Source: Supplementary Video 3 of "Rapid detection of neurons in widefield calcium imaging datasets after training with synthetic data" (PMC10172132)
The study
The authors build DeepWonder, a neural-network pipeline trained on simulated recordings made with and without background, and test it on one-photon widefield calcium movies of mouse brain.

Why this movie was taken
It applies the pipeline to a cortex-wide recording from the RUSH system, a multi-camera widefield microscope, viewed through a cranial window. The mouse is head-fixed and awake during imaging, apart from any anaesthesia given as part of the experiment. The line is probably Rasgrf2-2A-dCre x Ai148, used for most cortical imaging, with GCaMP6f (brighter when calcium rises) in layer 2/3 neurons. Grey-scale images labelled RUSH are raw fluorescence; those labelled DeepWonder are computed from them. The first frame is raw only; in the last, the top half is DeepWonder and the bottom half raw, with a boxed area enlarged in both versions. Field 7 x 6 mm, covered by 12 camera sub-fields; 0.8 µm pixels; acquired at 10 Hz. The printed clock runs from 00:00 to 03:15 (apparently min:s). Scale bars 500 µm, and 80 µm in the enlargement.

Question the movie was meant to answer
How does the processed recording compare with the raw one across the cortex, and can individual neurons and their activity be made out in each?

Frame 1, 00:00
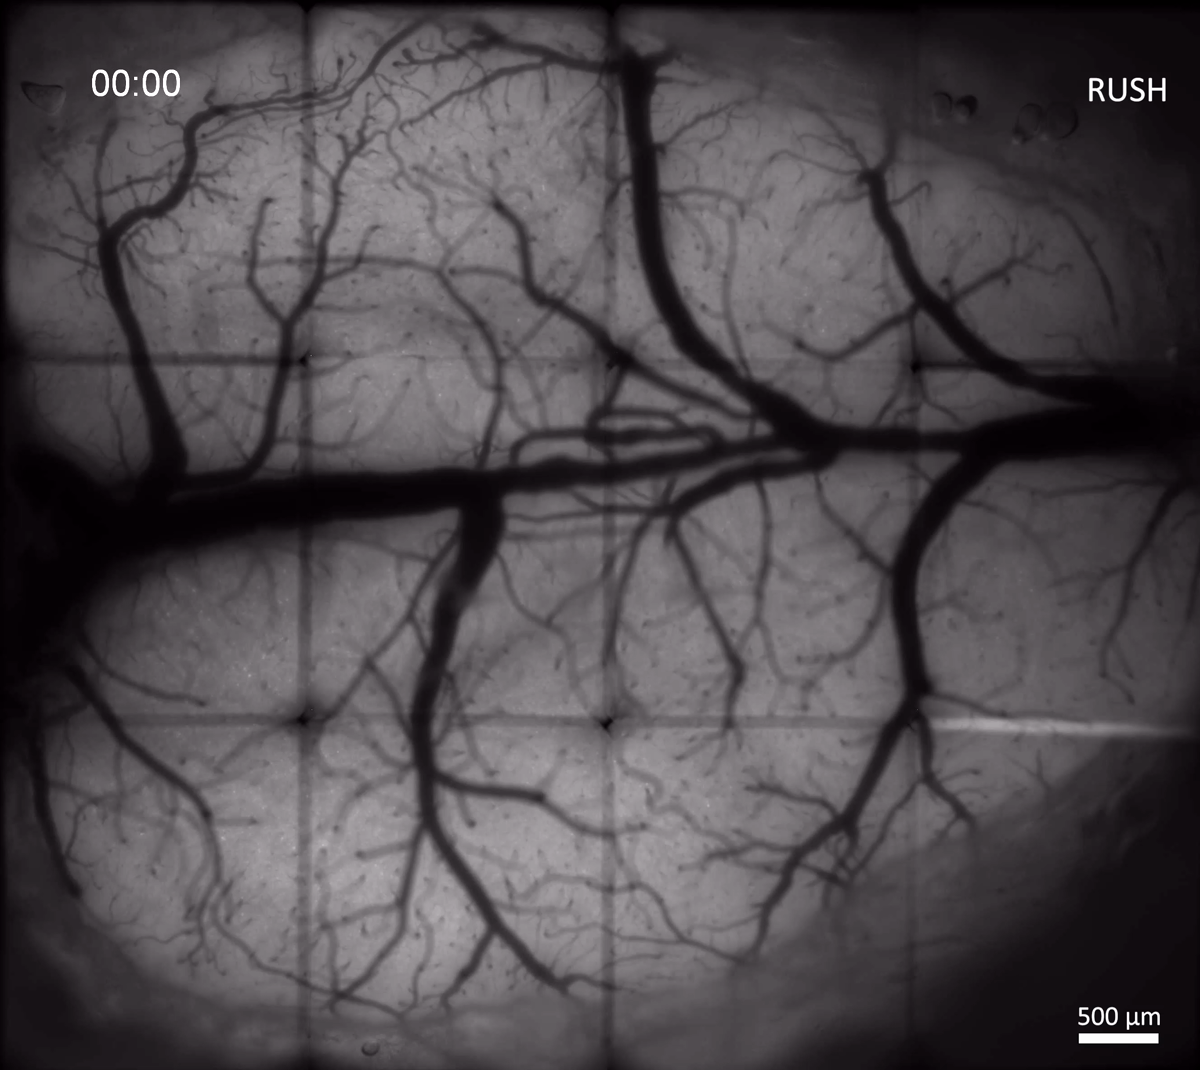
The dorsal cortex of both hemispheres lies under the window, divided by the large midline venous sinus, into which thick veins drain from either side. Layer 2/3 excitatory neurons here probably express GCaMP6f. When such a neuron fires, calcium enters through voltage-gated channels and binds the sensor, so its soma brightens within tens to hundreds of milliseconds and fades over roughly a second or less after a brief burst. These cells exchange signals locally, across cortical areas and through the callosum, so recording both hemispheres together could show whether distant neurons fire together.

At this moment the tissue gives a broad, almost even glow, with only a few faint specks that may be somata. The glow probably sums resting and active GCaMP in dendrites, axons and out-of-focus cells, plus scattered light, burying single-cell signals. Haemoglobin absorbs light, so the vessels appear as dark trees, and the small dark dots are probably vessels diving into cortex. The straight grid lines are camera seams, not anatomical borders.

The vasculature looks intact, but one raw frame cannot tell a firing neuron from a steadily bright one. The experiment asks whether removing background reveals individual cells and their changes over time.

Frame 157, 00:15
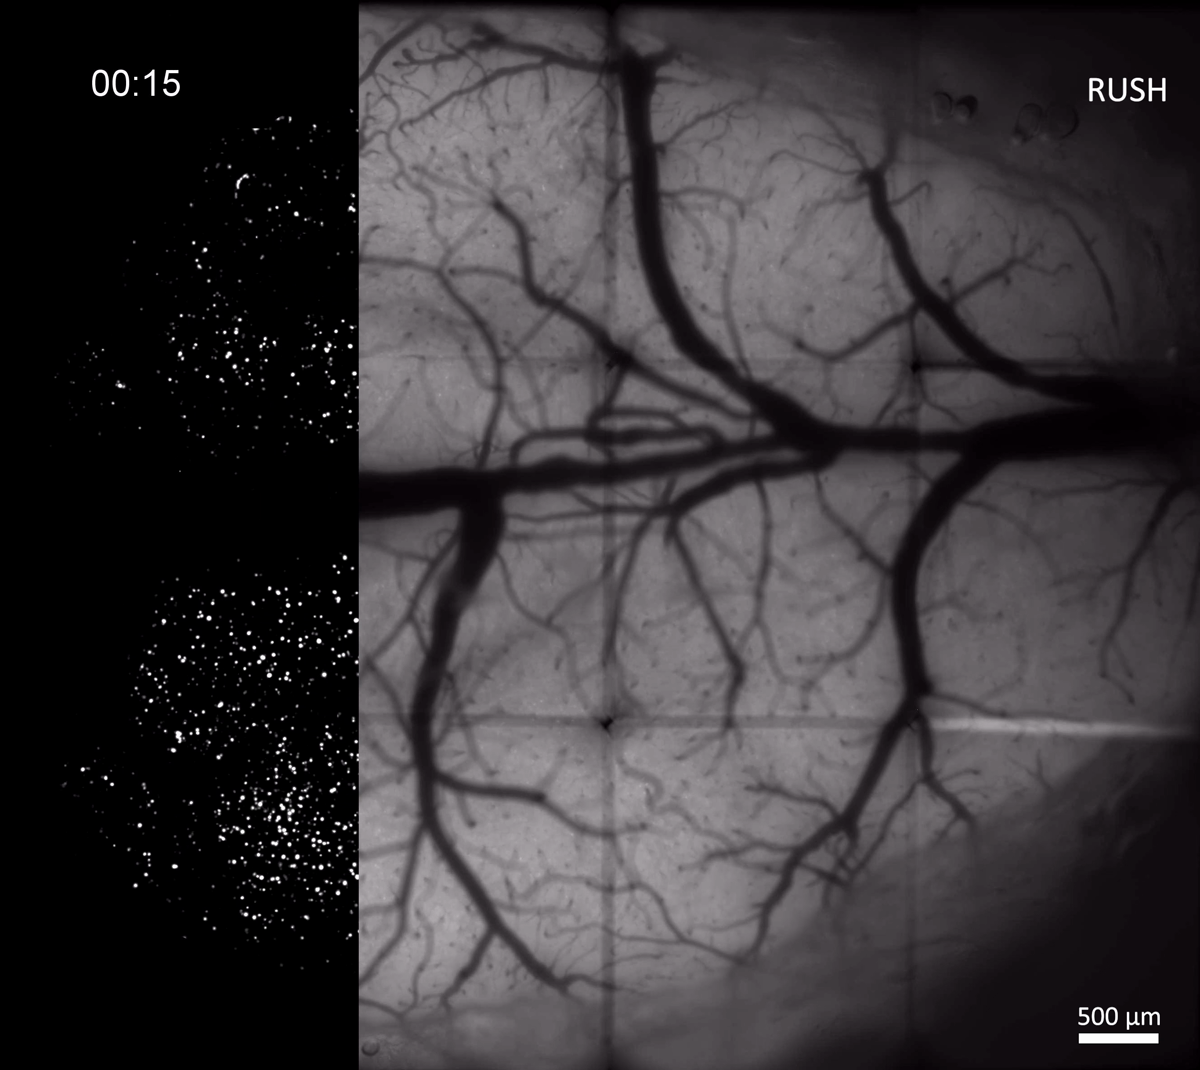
Many layer 2/3 neurons probably have raised calcium at this moment, now that the background has been computed away. Hundreds of separate, soma-like spots appear in both hemispheres within the processed strip. They did not all fire at once: the raw glow made no jump across the field, and the spots appear only where DeepWonder output replaces it. This supports the earlier idea that out-of-focus and neuropil fluorescence was hiding cell signals. The raw cortex was not entirely still, however. Around 00:10, patches in the denser hemisphere brightened by several percent and then eased, which probably reports brief local activity in neuropil and somata.

The spots are densest in the lateral part of one hemisphere and sparser in the other. That could reflect more active neurons, but uneven expression, focus or detection could do the same. Empty bands follow the midline sinus and large veins, where blood absorbs light from neurons beneath, so they need not be silent tissue. One curved streak is unlike a soma and may be a vessel-edge residue. A single processed frame cannot yet show transients or synchrony.

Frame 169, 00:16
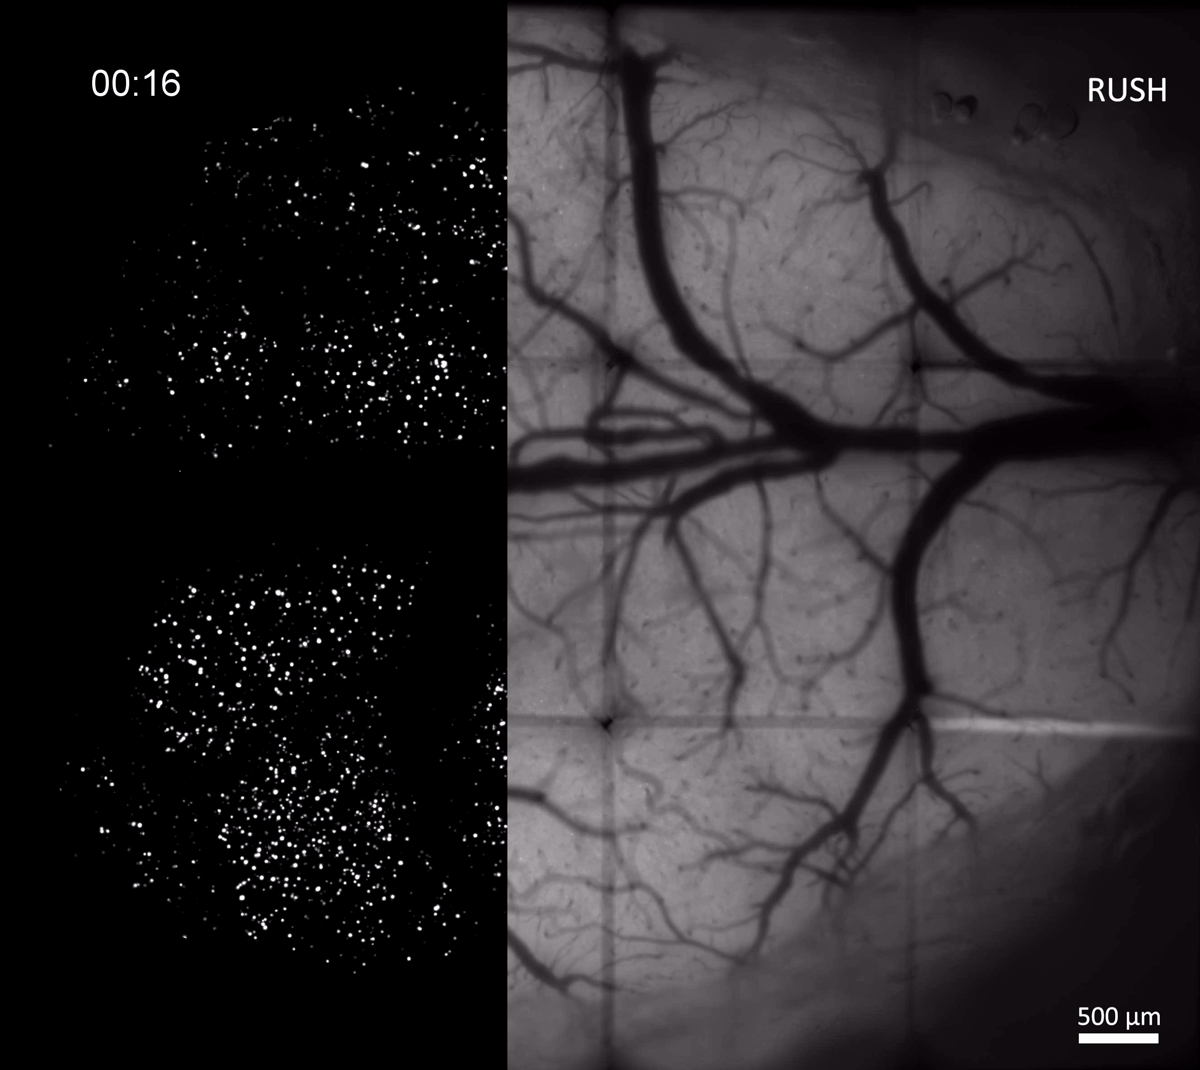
Within about a second, individual layer 2/3 neurons probably change calcium on their own schedules. Inside the strip already processed at 00:15, a pair of bright somata in the sparser hemisphere dims while a loose group nearer its lateral edge brightens. Across the strip, about two in five bright somata keep most of their brightness, about a third lose most of theirs, and others take their place. Such mixed changes fit GCaMP6f transients, rising quickly after spikes and decaying as the neuron pumps calcium out, and argue against one shared brightness change. The remaining raw cortex covers other cells, so it cannot test these changes.

Most newly visible cells were merely uncovered as the processed area widened, so they do not signal recruitment. The dense lateral patch persists, and somata reappear on the far side of the large vein, leaving an empty band along its course; this strengthens the idea that blood hides cells there.

The curved streak nearly fades away, so a fixed vessel-edge residue now looks less likely; slight vessel movement or a transiently active neurite could explain it.

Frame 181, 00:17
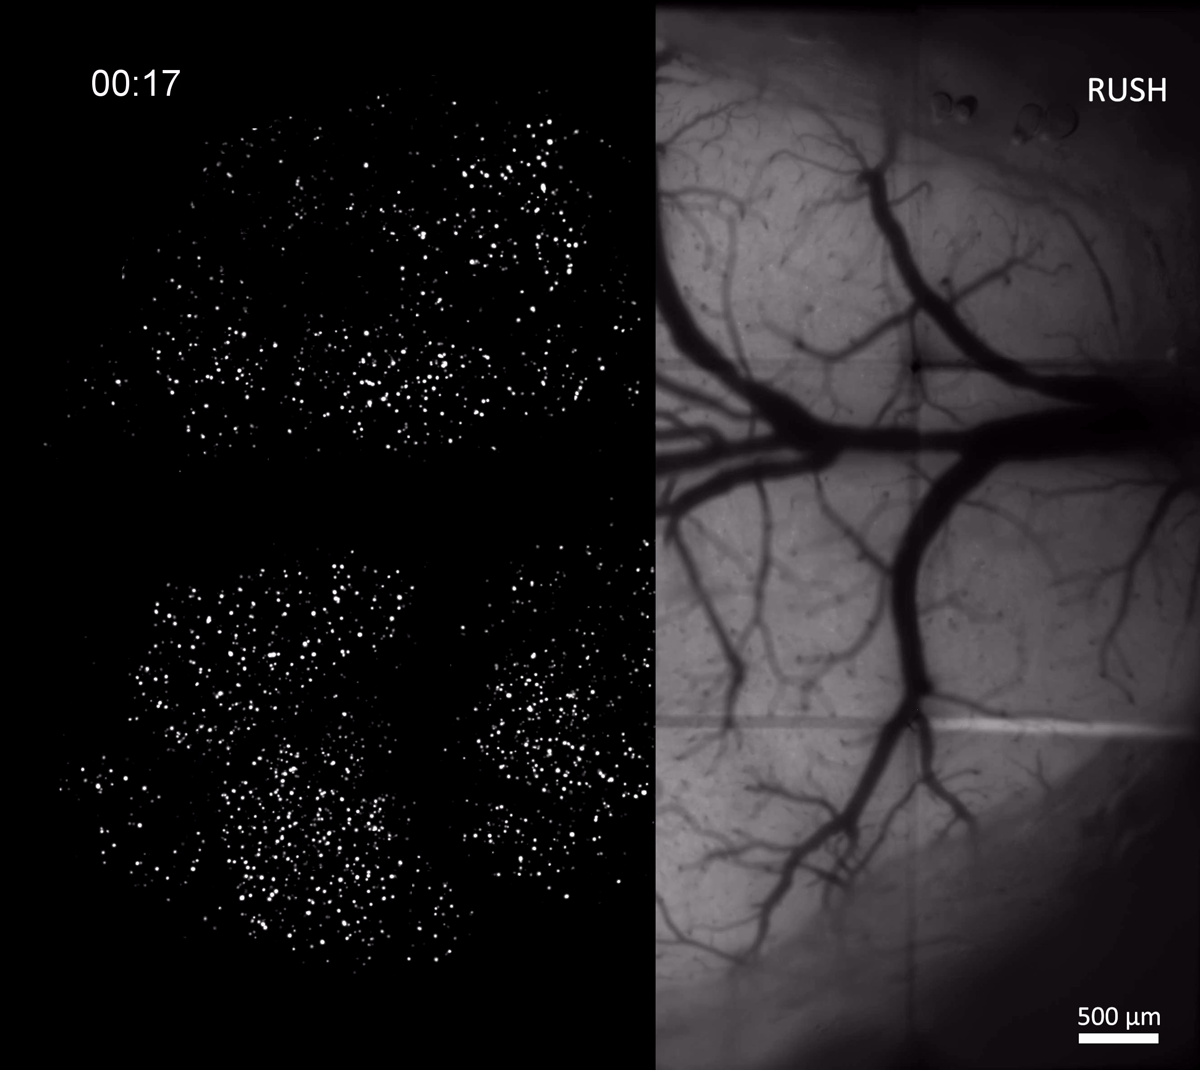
Layer 2/3 neurons change places as the brightest cells within about a second, while each crowded field keeps its overall level. Of the somata bright at 00:16, a little over a third keep most of their brightness and a similar share lose most of theirs, as others brighten between them. A loose group near the midline in the sparser hemisphere becomes easier to see in this exchange. Short GCaMP6f transients in neurons firing out of step would explain why the cells turn over but the field does not, though the computation may sharpen the contrast.

The second crowded field of somata, across the empty band from the dense lateral patch, was uncovered rather than recruited: once revealed, its density persists although its brightest members change. High density is therefore not confined to that first patch. Within the new field, a narrow cell-poor gap follows a vein seen in the raw tissue at 00:16, the clearest support yet for blood hiding neurons beneath it. The two hemispheres show no obvious shared surge.

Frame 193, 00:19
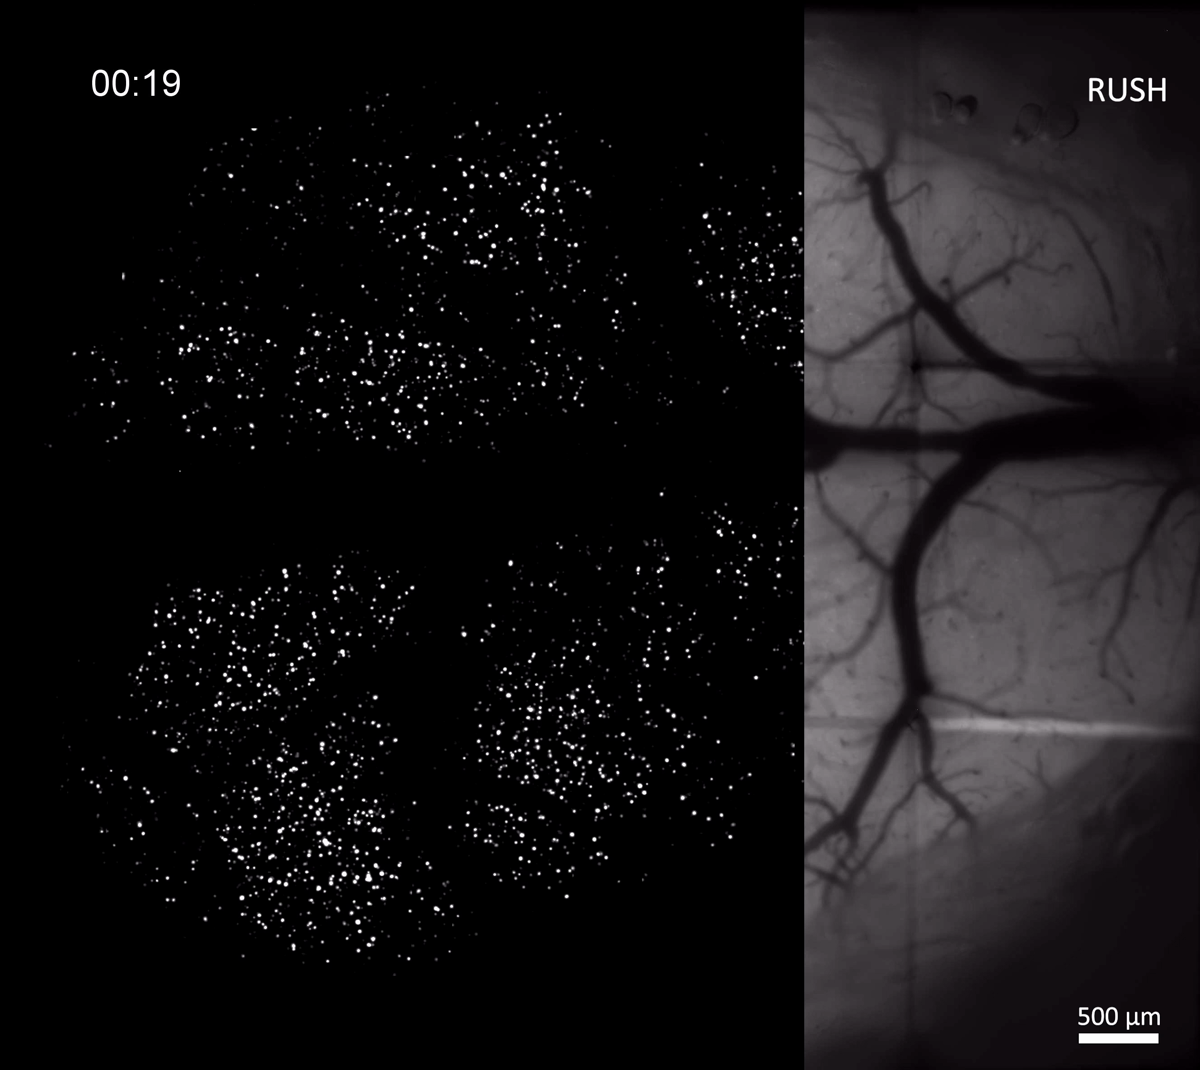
Small groups of layer 2/3 neurons probably become active as others fall quiet, so each patch keeps its place while its brightest members change. In the lateral dense patch, a cluster of somata brightens within about the last second and stays bright. In the opposite hemisphere, some cells near one end of the established field dim while neighbours farther in brighten. Recently active local circuits could produce this turnover as spiking brings in calcium and pumps clear it, though DeepWonder may exaggerate small changes. No surge spans both hemispheres.

Another crowded group, across a thick vein in that second hemisphere, was uncovered rather than recruited. "Sparser hemisphere" was therefore too broad a label; the density varies locally. The empty band follows the vein seen raw at 00:17, again fitting absorption by blood. Yet the lateral margin of the denser hemisphere also yields almost no somata, even between its visible vessels, so cortical curvature, poor focus or weak expression probably contributes there.

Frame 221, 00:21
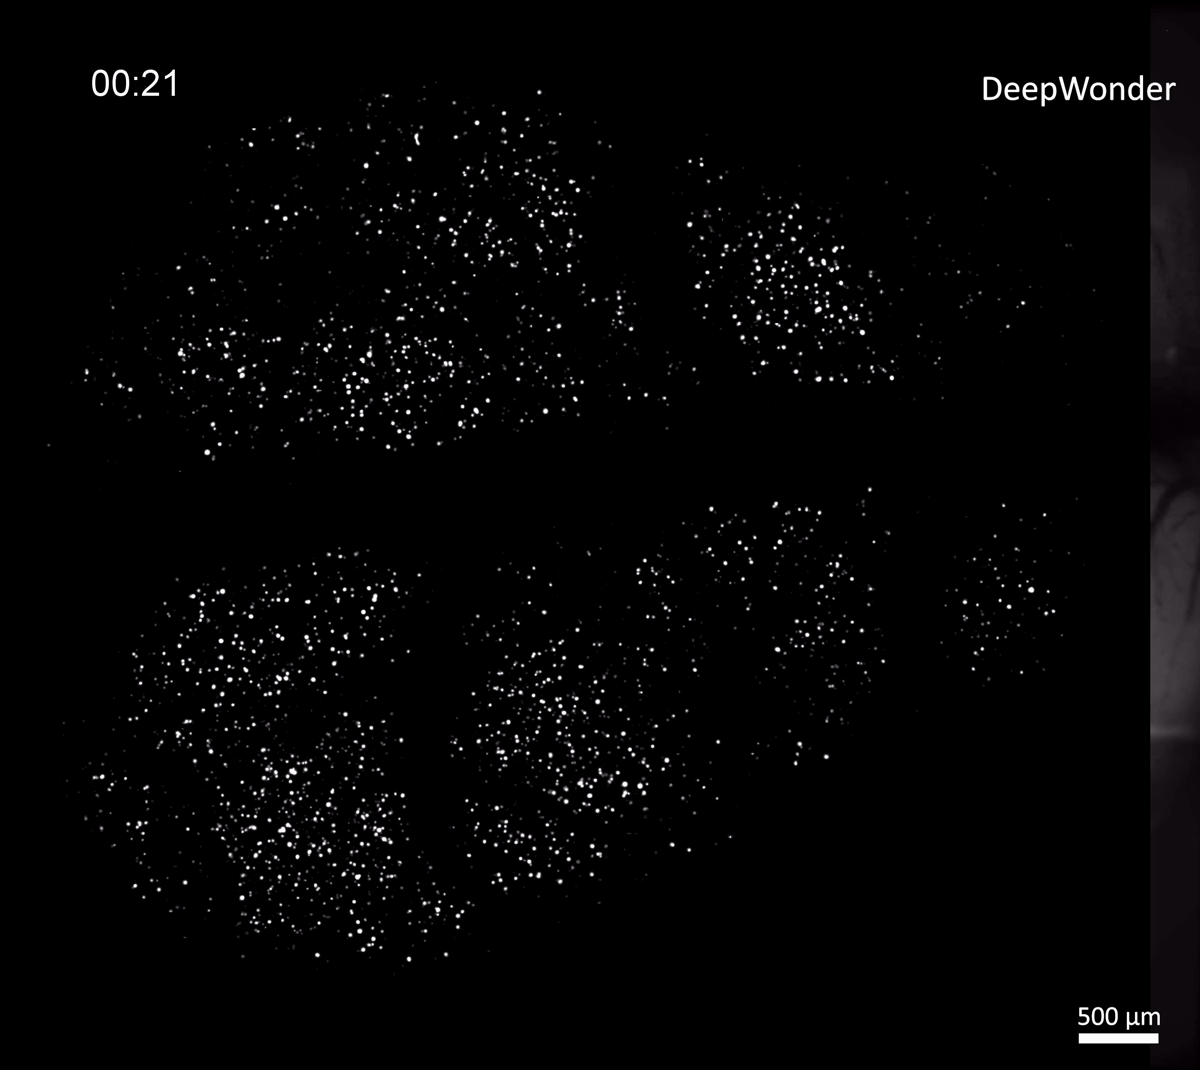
A compact group of layer 2/3 neurons probably fires together late in this interval. At the lateral edge of the second crowded field in the denser hemisphere, neighbouring somata brighten by more than half in just under a second, peak shortly before 00:22 and already begin to ease. Over the same interval the lateral patch that led at 00:19 loses brightness across its whole width. Shared input could drive such neighbours together, but no surge joins the hemispheres.

The outermost groups were uncovered, not recruited. In the denser hemisphere, an island of somata lies beyond a gap that follows the thick vein seen raw at 00:19. In the other hemisphere, the crowded group ends along a matching diagonal vein. Both edges fit absorption by blood.

Beyond that diagonal vein, however, cells are few and dim although the raw tissue glowed clearly. Broad fluorescence therefore does not guarantee resolvable somata; neuropil, defocus, weak labelling or low activity could explain the shortage.

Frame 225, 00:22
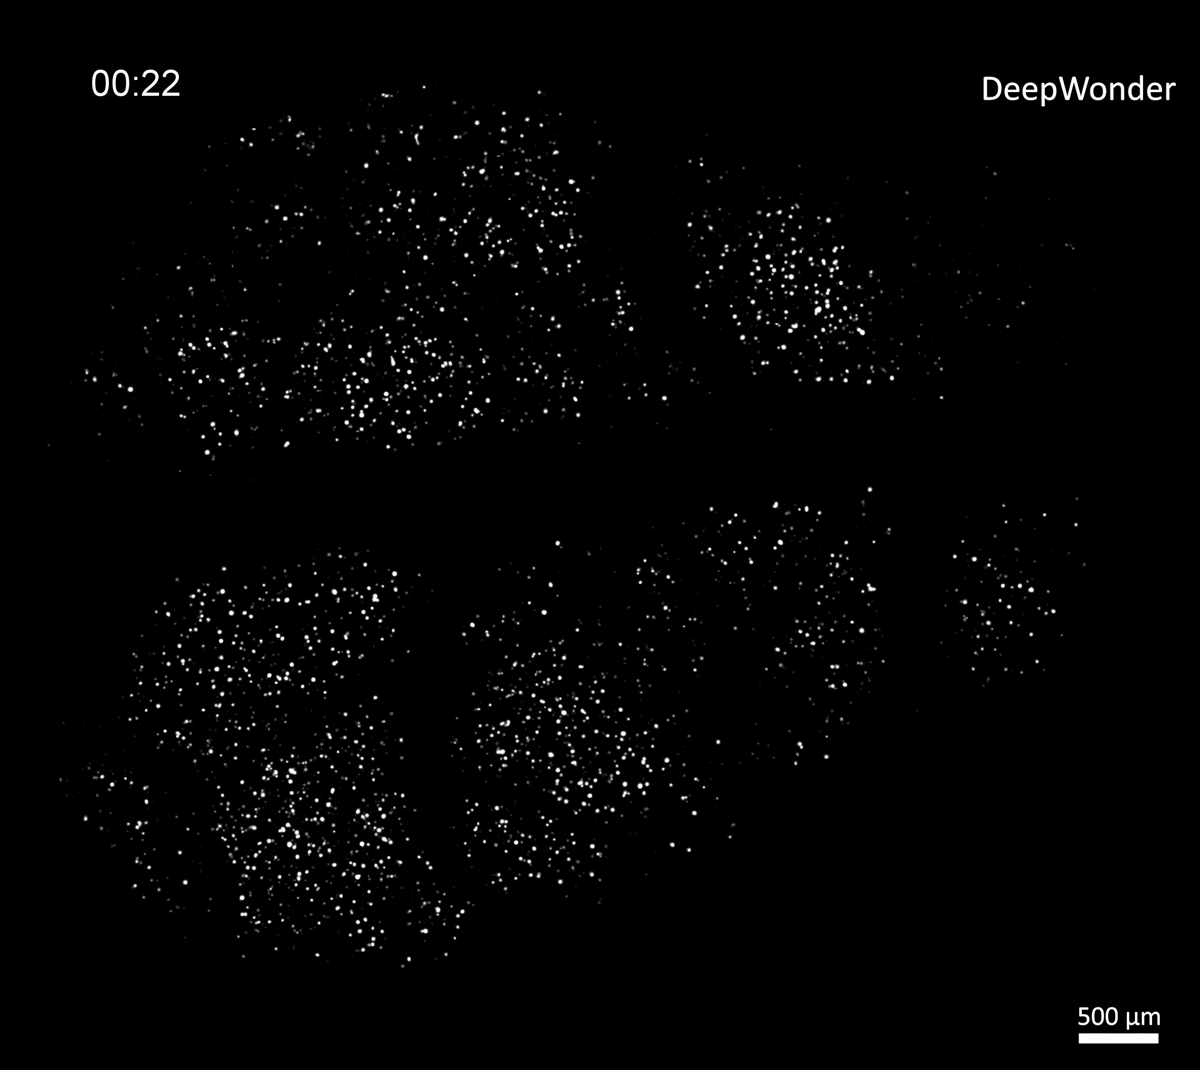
Layer 2/3 neurons largely keep their calcium levels here, as expected when less than half a second separates the two views, and what changes is confined to a few cells in small neighbourhoods. In the outermost island of the denser hemisphere, two adjacent somata on the side facing the thick vein brighten while most of the island's other cells persist. Across that vein, a few somata at the field's edge and another small group farther laterally also brighten, as some cells nearer the midline dim. Almost no bright soma loses most of its light, whereas about one in six bright ones was dim just before. Fast calcium entry after spikes and slower clearance would produce this asymmetry, though so brief a comparison cannot rule out computational fluctuation. The two hemispheres show no common surge.

The last uncovered tissue yields almost no somata, although it glowed in raw form and carried branching vessels at 00:21. This strengthens the view that glow alone does not mean resolvable neurons: the light there probably comes from neuropil, defocused cells or scatter, or the neurons were too quiet to detect.

